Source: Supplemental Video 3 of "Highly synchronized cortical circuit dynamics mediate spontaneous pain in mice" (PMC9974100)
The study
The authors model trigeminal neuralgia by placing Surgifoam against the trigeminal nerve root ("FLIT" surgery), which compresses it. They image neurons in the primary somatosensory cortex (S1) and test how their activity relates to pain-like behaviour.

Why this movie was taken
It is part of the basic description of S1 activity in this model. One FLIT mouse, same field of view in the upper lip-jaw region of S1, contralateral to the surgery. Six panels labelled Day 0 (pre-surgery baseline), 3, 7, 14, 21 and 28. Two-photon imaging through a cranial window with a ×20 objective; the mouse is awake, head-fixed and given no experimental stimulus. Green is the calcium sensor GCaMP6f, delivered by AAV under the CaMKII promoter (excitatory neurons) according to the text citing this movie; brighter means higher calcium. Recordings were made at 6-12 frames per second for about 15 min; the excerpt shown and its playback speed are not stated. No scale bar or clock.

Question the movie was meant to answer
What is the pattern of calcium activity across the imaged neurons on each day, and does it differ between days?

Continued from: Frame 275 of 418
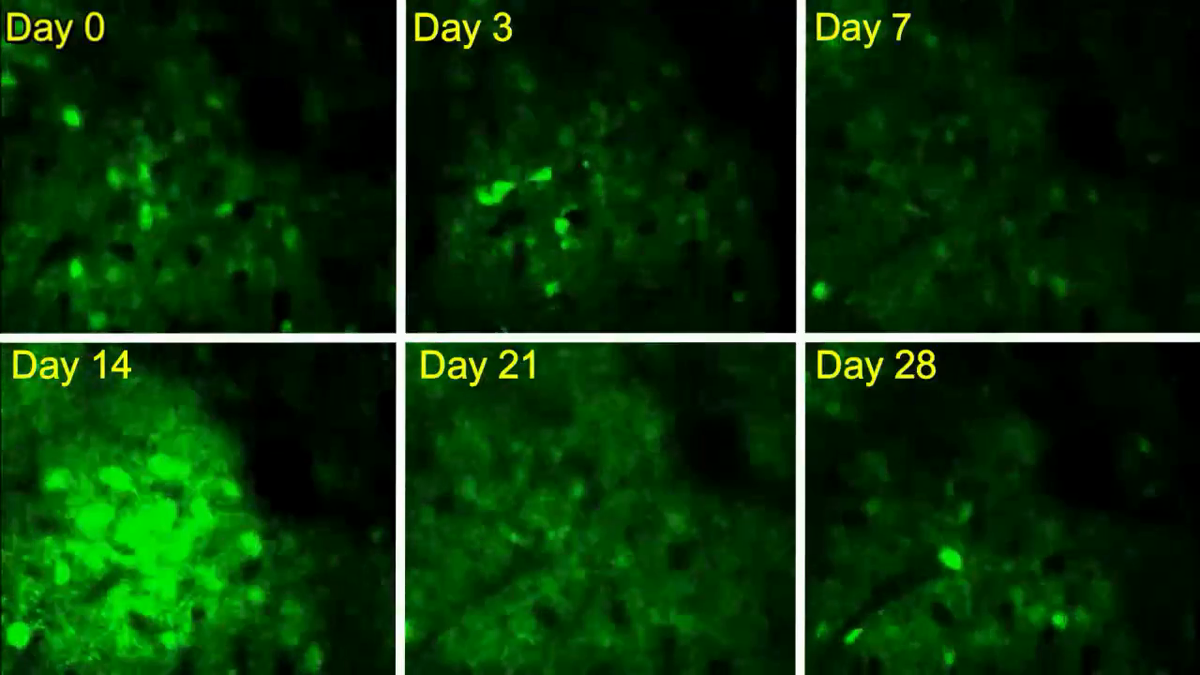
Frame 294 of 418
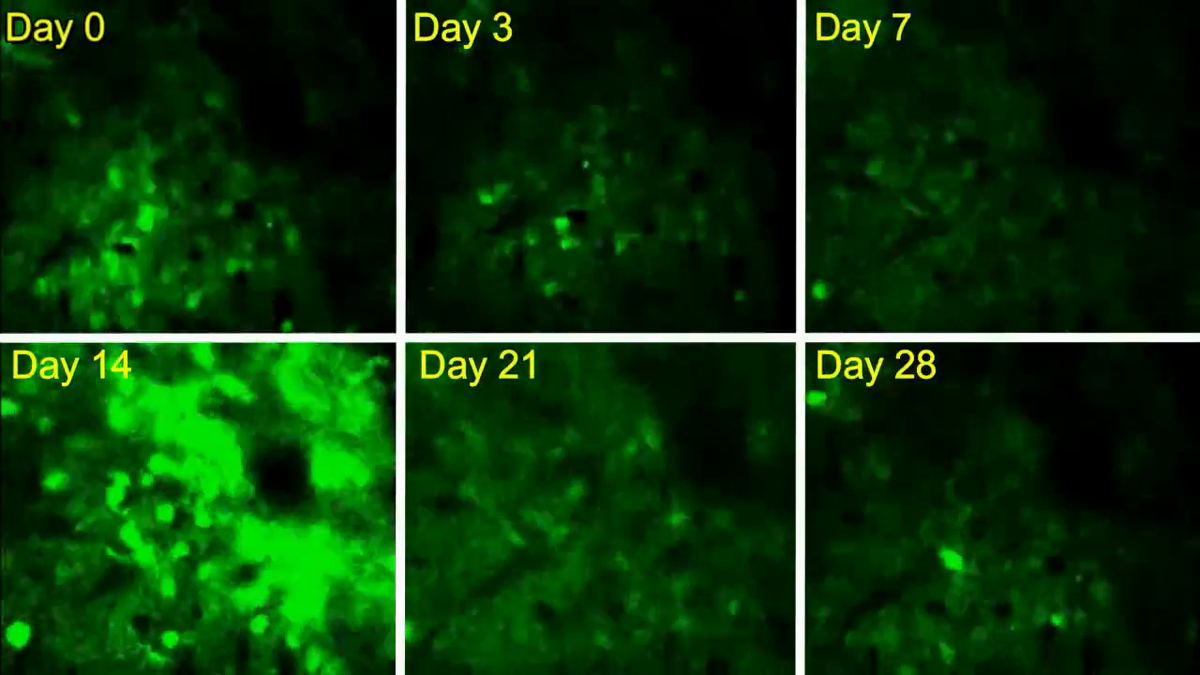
On Day 14 the burst travels outward from its central origin. The saturated core first expands to the vessel's edge. The far side and then the centre break up into separate somata while cells along the edge stay active. Tissue across the vessel, dim until now, lights up next, first as diffuse neuropil and then to saturation, together with tissue beside and below it.

Activity thus seems to move around the vessel, roughly opposite to Day 21, which weakens the idea of one preferred route. Horizontal excitatory connections running both ways, with inhibition or synaptic fatigue quieting the tissue behind, could explain this; sequential input or a seizure-like wave remains possible.

On Day 21 the vessel side flares briefly: neuropil and several somata beside, below and across the vessel brighten together, then dim within a few frames without recruiting the rest. The same tissue that started this day's first burst can therefore also fail to ignite it.

Day 0 ends with a modest local rise in somata and neuropil. Day 3's cluster fades, Day 7 shows only brief firing in a few cells, and Day 28's central soma stays bright.

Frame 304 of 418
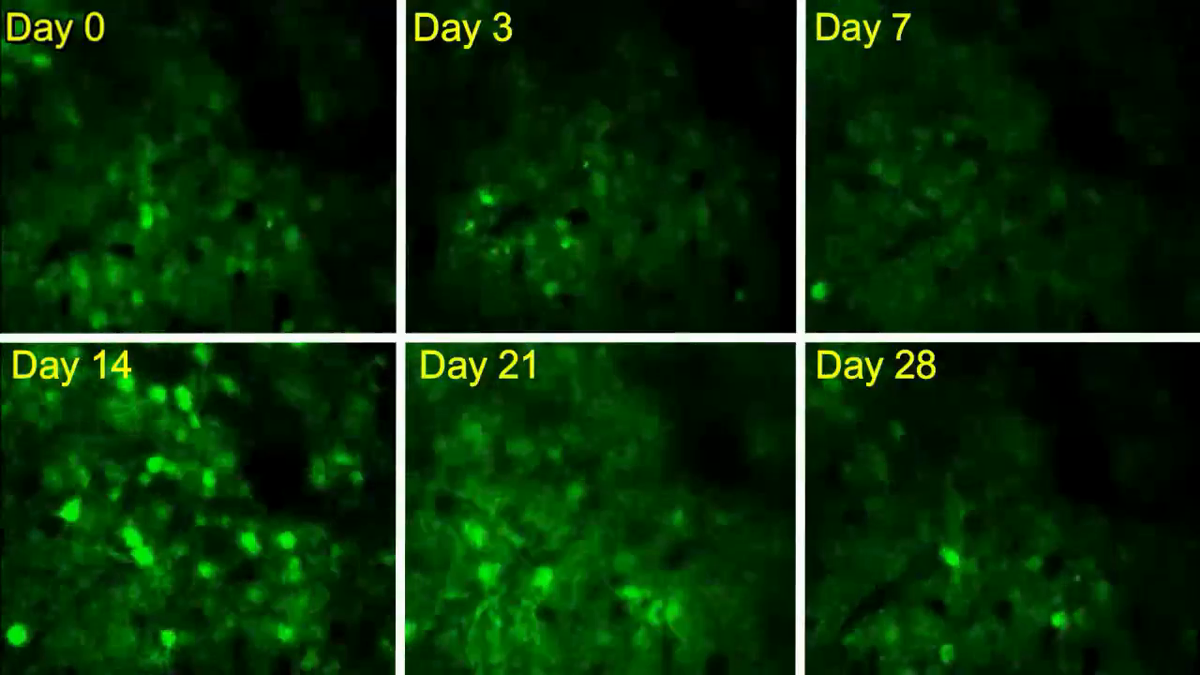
On Day 14 what remains of the burst ends almost at once. Tissue beside, below and across the vessel stays saturated briefly, then within one or two frames breaks up together into separate somata over dim neuropil, although the edge was recruited well before the other two. The centre and far side, which fired first, had already fallen apart. The shutdown therefore has two parts: early groups quiet separately, as local inhibition or synaptic fatigue would predict, and the last active groups stop together, as loss of a shared drive or widespread inhibition would predict. Saturation may hide earlier local decay.

On Day 21 neuropil rises weakly over a broad area and settles without mass firing. At the end of the interval, neurons and fine neurites farther from the vessel brighten abruptly while the vessel side hardly changes. This is a local flare; whether it can ignite the wider network is not yet shown.

The central Day 28 soma remains active, and other cells there flicker briefly. Day 0's local rise fades, with one soma firing separately. Days 3 and 7 stay sparse.

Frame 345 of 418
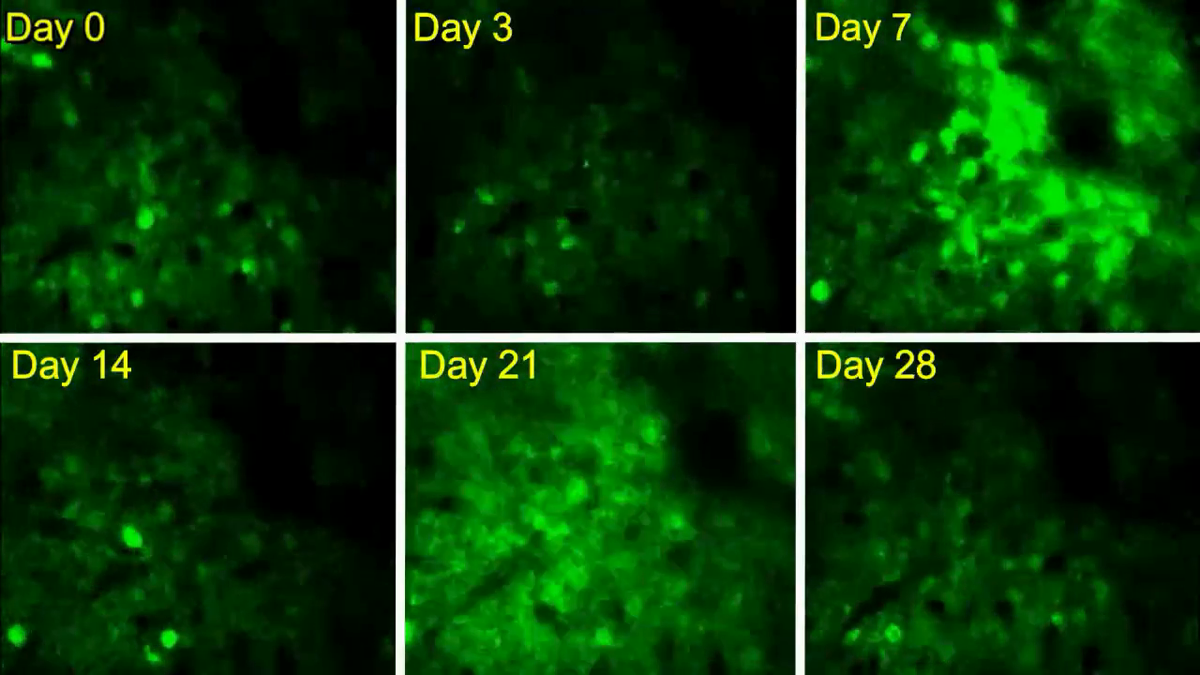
On Day 7 the network fires another large burst around the big vessel. Excitatory cells there stay quiet, then a few somata at the vessel's edge and the neuropil on both sides brighten together, and dozens of neurons quickly reach display saturation while tissue farther away is largely spared. This closely repeats the day's first burst, in place and in the early joining of tissue across the vessel, whereas the second began in the centre and crossed the vessel late. The vessel side is thus a favoured assembly or input site on this day, but not the only one.

On Day 21 the flare far from the vessel lasts about one frame and dies out within the broad neuropil glow, so that local firing did not ignite the network. Later a mild rise around the vessel gives way to a stronger one that fills the near side, with many moderately bright somata but little response across the vessel, probably shared input that has not yet triggered runaway firing.

Day 14 settles to a few persistently bright somata, and Day 28's central soma finally dims. Day 3 shows one mild broad rise, then small, shifting groups; Day 0 stays scattered.

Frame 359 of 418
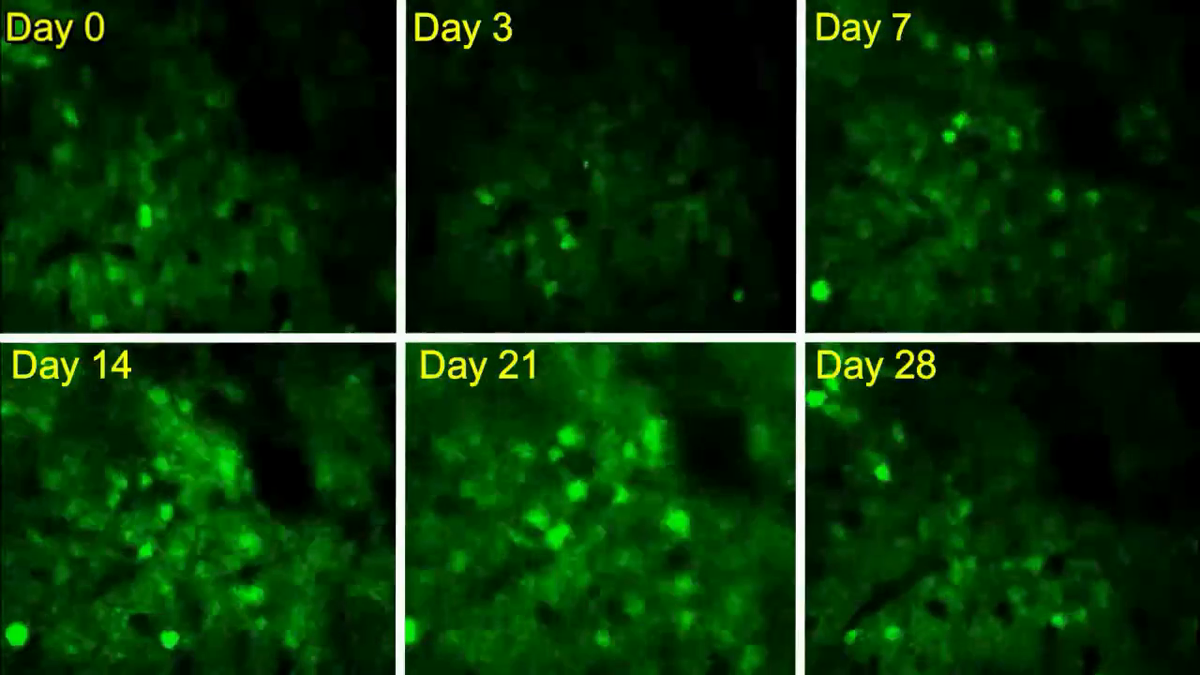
On Day 21 the shared input I suspected does tip the network into mass firing. The broad neuropil rise becomes a dense, near-saturated sheet of somata and neuropil on the near side of the vessel, with no matching response across it. The sheet thins to separate somata, then fires a second time within a few frames before resolving again. Excitatory drive therefore outlasted the first volley, and neither inhibition nor synaptic fatigue silenced the group at once. As the somata fade, a weaker glow passes beside, below and across the vessel.

Day 7's burst collapses over a similar stretch. The column beside the vessel breaks up slightly before the tissue below it, a staggered ending that fits local fatigue or inhibition better than the joint final stop of Day 14's last burst. The longest-lasting somata fade gradually, probably as they clear calcium.

On Day 14 the persistent central soma falls silent, then a mild neuropil rise is followed by abrupt recruitment along the vessel's edge, unlike the preceding central ignition. Two edge somata stay bright throughout. Day 3's cluster flares and fades, Day 28 cells fire in small shifting groups, and Day 0 remains scattered.

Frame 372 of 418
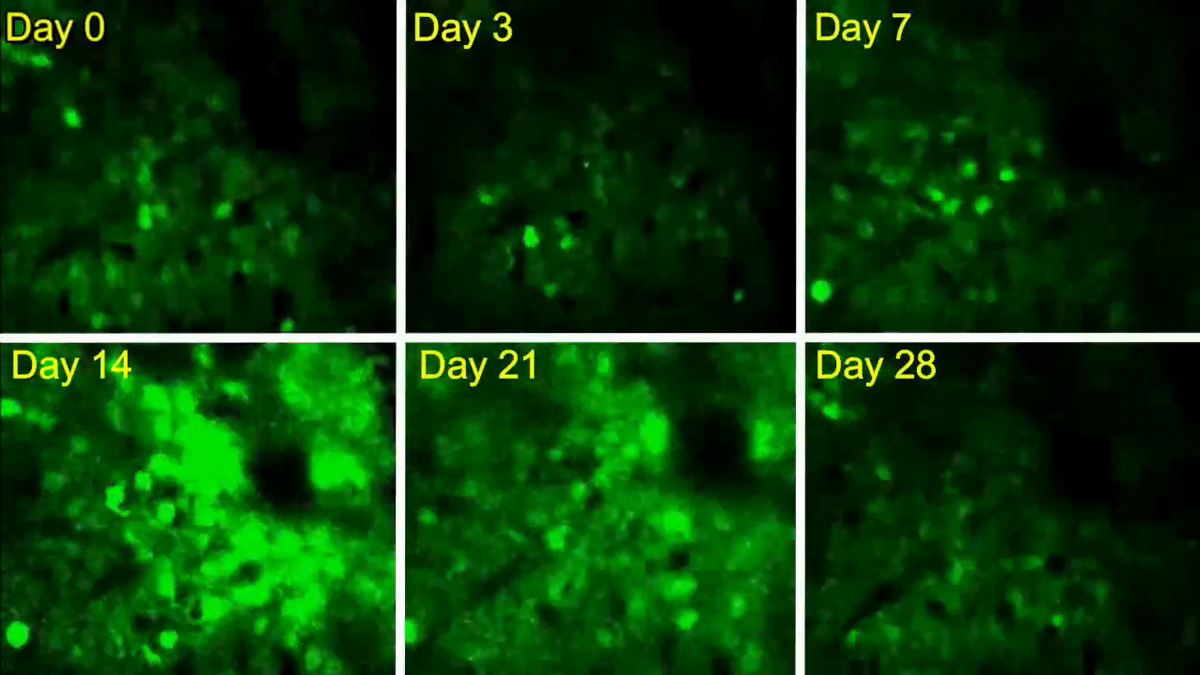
On Day 14 the network fails once, then ignites on both sides of the large vessel. The edge recruitment I described was a false start: its neuropil dims within a few frames, leaving separate somata. Neuropil then rises again on both sides, and tissue across the vessel becomes dense and bright while near-side somata are still distinct. The near edge and the tissue below it then jump to saturation, while the side farthest from the vessel is largely spared. Near-simultaneous recruitment across the vessel fits shared input better than a wave crossing the field, with recurrent excitation probably amplifying it. The cells left active by the failed flare may have primed the second.

Day 21's sheet sinks to a diffuse glow, then both sides of the vessel brighten again. The quick return suggests that inhibition or synaptic fatigue had largely lifted, or that new drive overcame it.

On Day 7 neuropil brightens mildly, then for about one frame neurons over the whole centre and far near side flash together, with nothing across the vessel. Only a central group of somata stays bright afterward, so this volley started in the central site but failed to sustain itself. Days 0 and 3 add single bright cells, and Day 28 quiets.

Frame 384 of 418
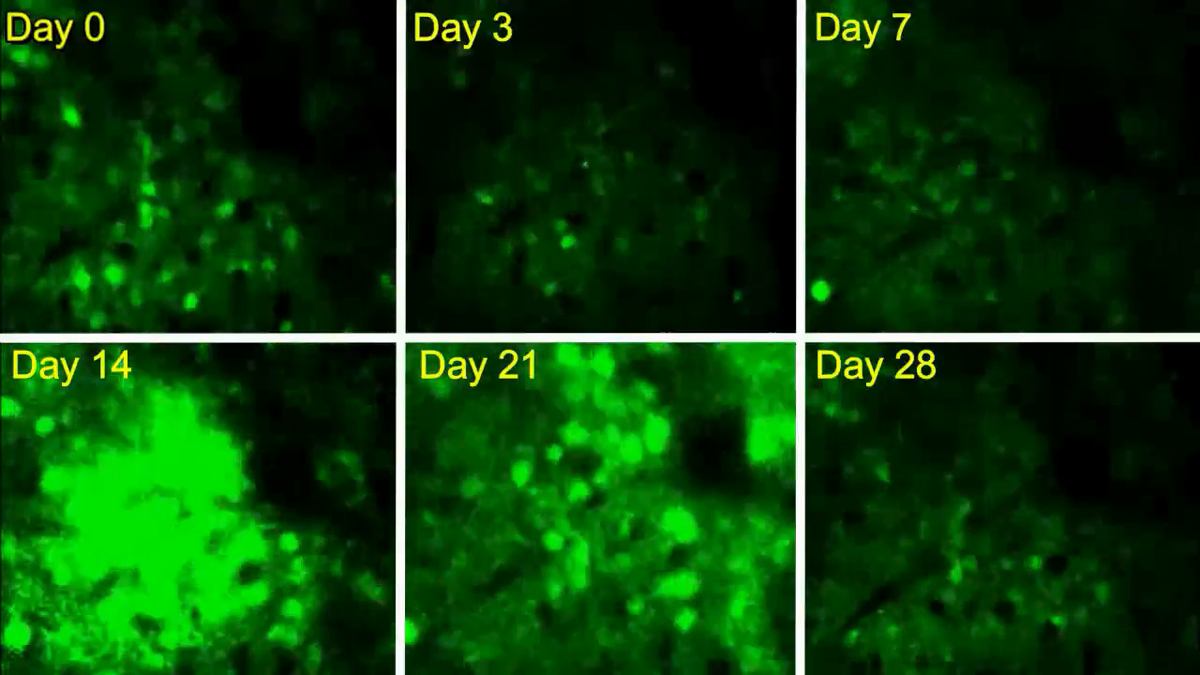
On Day 14 the burst shifts away from the large vessel and into the centre of the near side, so my note that the far side was largely spared held only for the early phase. Tissue across the vessel fades first and the tissue below it breaks into separate somata, while somata and looping neurites farther out light up and then merge into a saturated sheet. This reverses the day's earlier centre-to-vessel route, supporting two-way horizontal connections. The core at the vessel's edge stays saturated throughout, so not every group is silenced once activity passes. The sheet briefly shrinks and then refills, suggesting renewed firing before inhibition or synaptic fatigue can end it.

On Day 21 the diffuse rise sharpens into many bright somata on both sides of the vessel, as expected when shared input begins to drive spiking.

Day 0 cells fire in turn without igniting their neighbours. Day 7's central group falls silent, a few Day 28 cells fire and fade, and Day 3's cluster weakens.

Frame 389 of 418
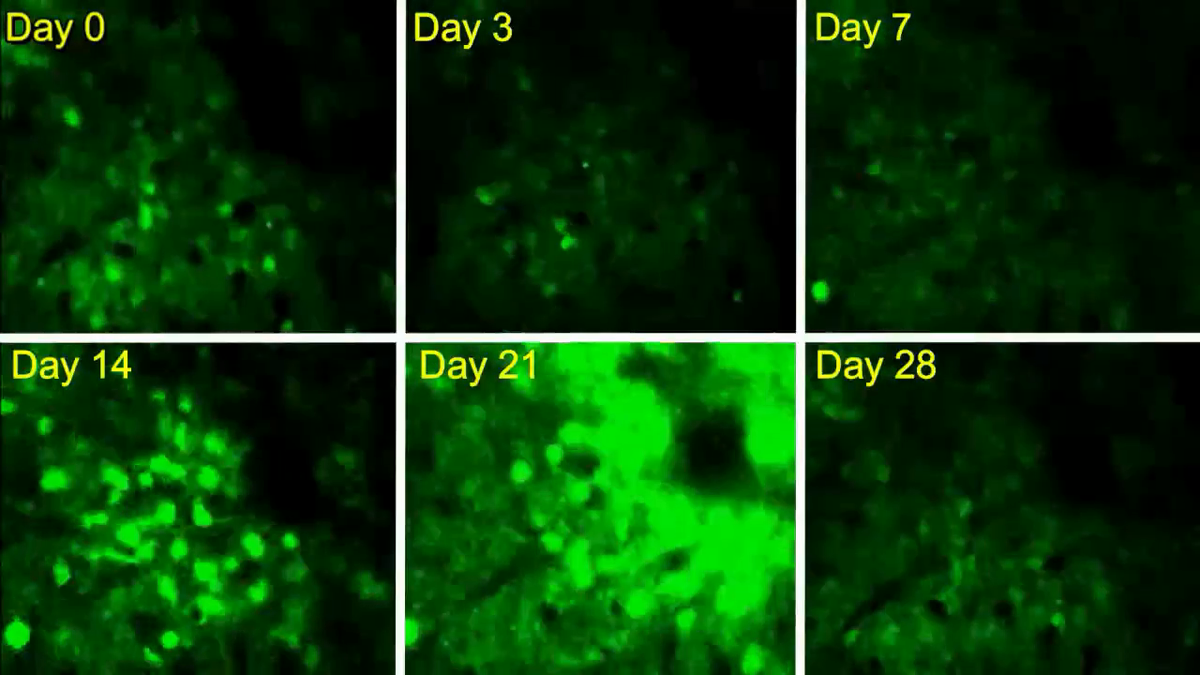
On Day 14 the burst ends in two steps: its outer margin erodes first, then the saturated core falls apart almost at once into separate somata and short bright processes over dimmer neuropil. The vessel edge and the centre were recruited at different times yet break up together, whereas the tissue across and below the vessel, an early part of this burst, had already stopped. That repeats this day's previous shutdown: some early groups quiet on their own, probably through local inhibition or synaptic fatigue, and the remaining core then stops jointly, as lost shared drive or widespread inhibition would predict, though saturation could hide earlier decay in the core. The somata then shrink and dim gradually, probably while clearing calcium.

On Day 21 the driven somata tip into mass firing. They thicken and merge slowly, then cells and neuropil beside and below the large vessel abruptly saturate, joining the already bright tissue across it. The side farthest from the vessel stays only moderately active. This step from ramp to jump suggests recurrent excitation crossing a threshold.

On Day 3 a neighbouring soma joins the cluster, one Day 7 cell fires briefly, Day 0 cells take turns, and Day 28 stays quiet.

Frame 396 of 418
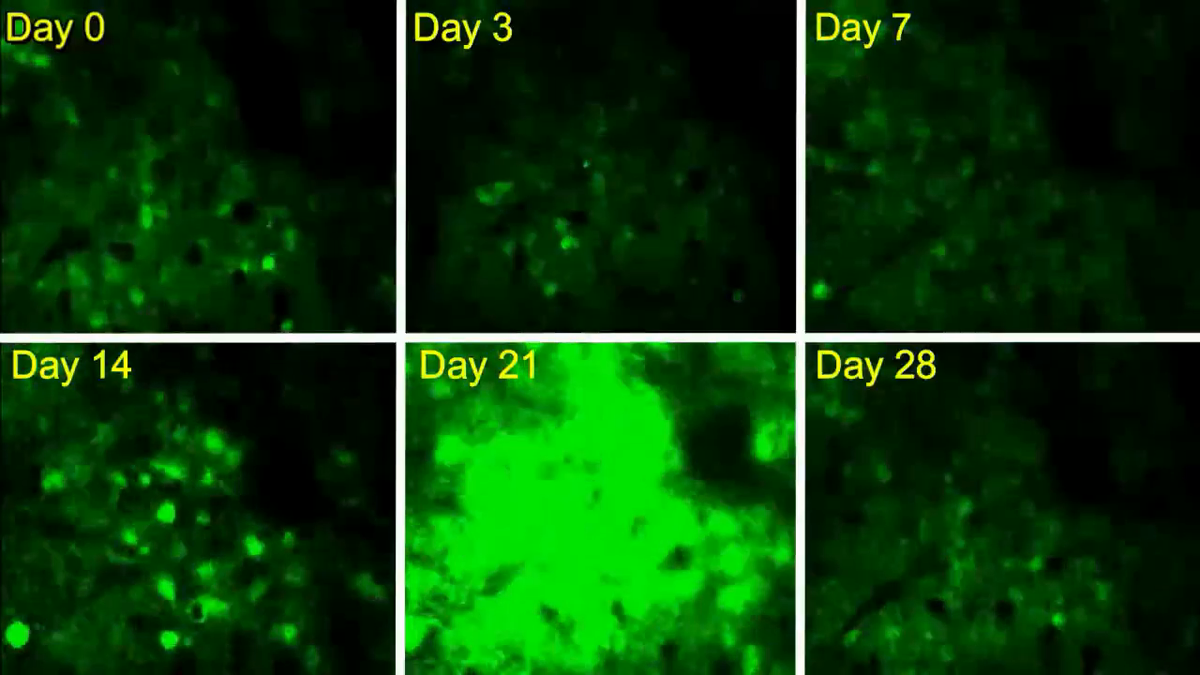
On Day 21 the burst moves from the large vessel into the near side, so my note that the farthest side stays only moderately active described just its early phase. Scattered somata and neurites ahead of the saturated region brighten first; the gaps between them then fill until much of the near side is one sheet. Meanwhile tissue across the vessel fades and the tissue below it breaks into separate patches, although the column at the vessel's edge stays saturated. This repeats the direction of Day 21's first burst, while its second stayed mainly on the near side. Horizontal excitation probably brings outlying cells to threshold before local recurrence recruits the rest, with inhibition or synaptic fatigue quieting some tissue behind; sequential input could look similar.

Day 14 somata keep dimming gradually except the persistent edge soma, consistent with calcium clearance after the burst. On Day 7 the edge soma vanishes and returns within a few frames while the tissue pattern changes, probably a brief slip of the focal plane; a small group at the corner away from the vessel lights up then and is still bright when the usual plane returns. Days 0, 3 and 28 show only local firing.

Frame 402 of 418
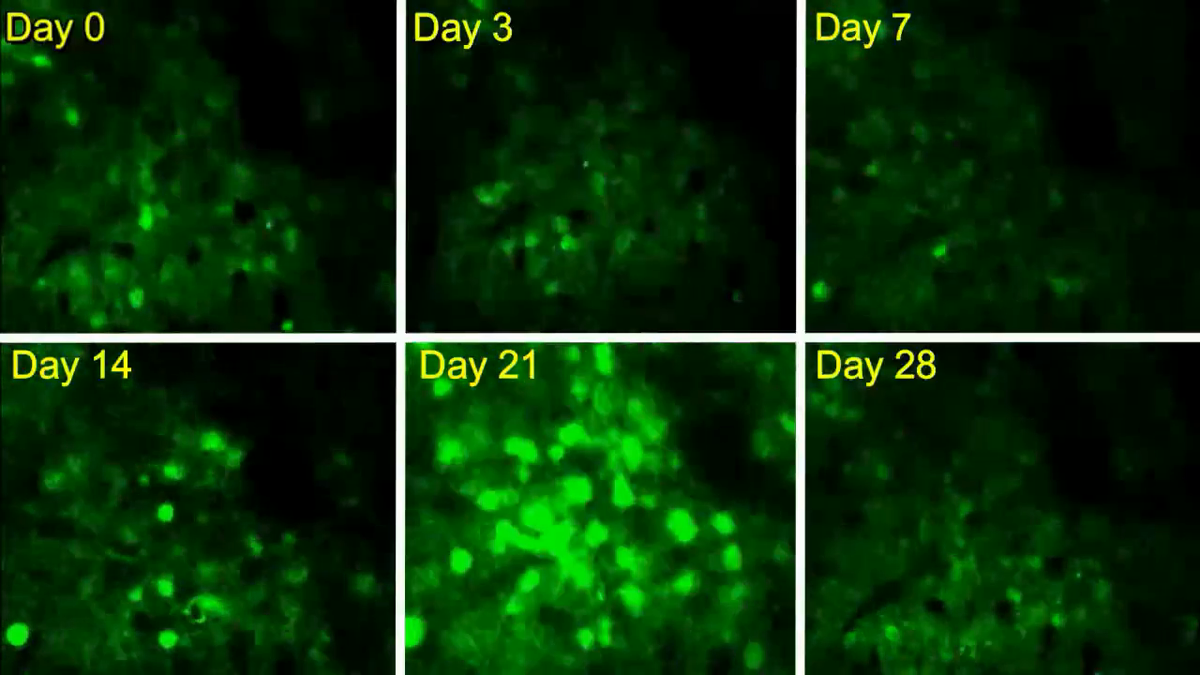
On Day 21 the burst shuts down in the same two steps as on Day 14. The sheet holds at saturation, its margin and a few inner gaps erode slightly, then within about one frame it falls apart into dozens of separate somata over much dimmer neuropil. The column at the vessel's edge and the later-recruited near side break up together, after the tissue across and below the vessel had already faded. The joint stop again favours lost shared drive or widespread inhibition for the last active groups, with local quieting earlier, although saturation may hide some decline. The somata then shrink more slowly, probably while clearing calcium. A central cluster stays merged, much as after this day's first burst, so that group may habitually take on more calcium or keep firing longer.

On Day 7 one neuron flares with its radiating dendrites, then only its soma remains bright; no neighbours ignite, so a strong single-cell event does not suffice. The edge soma there is steadily bright again now that the usual plane has returned. Day 14 keeps dimming, Day 3's neuropil rises faintly, and Days 0 and 28 stay local.

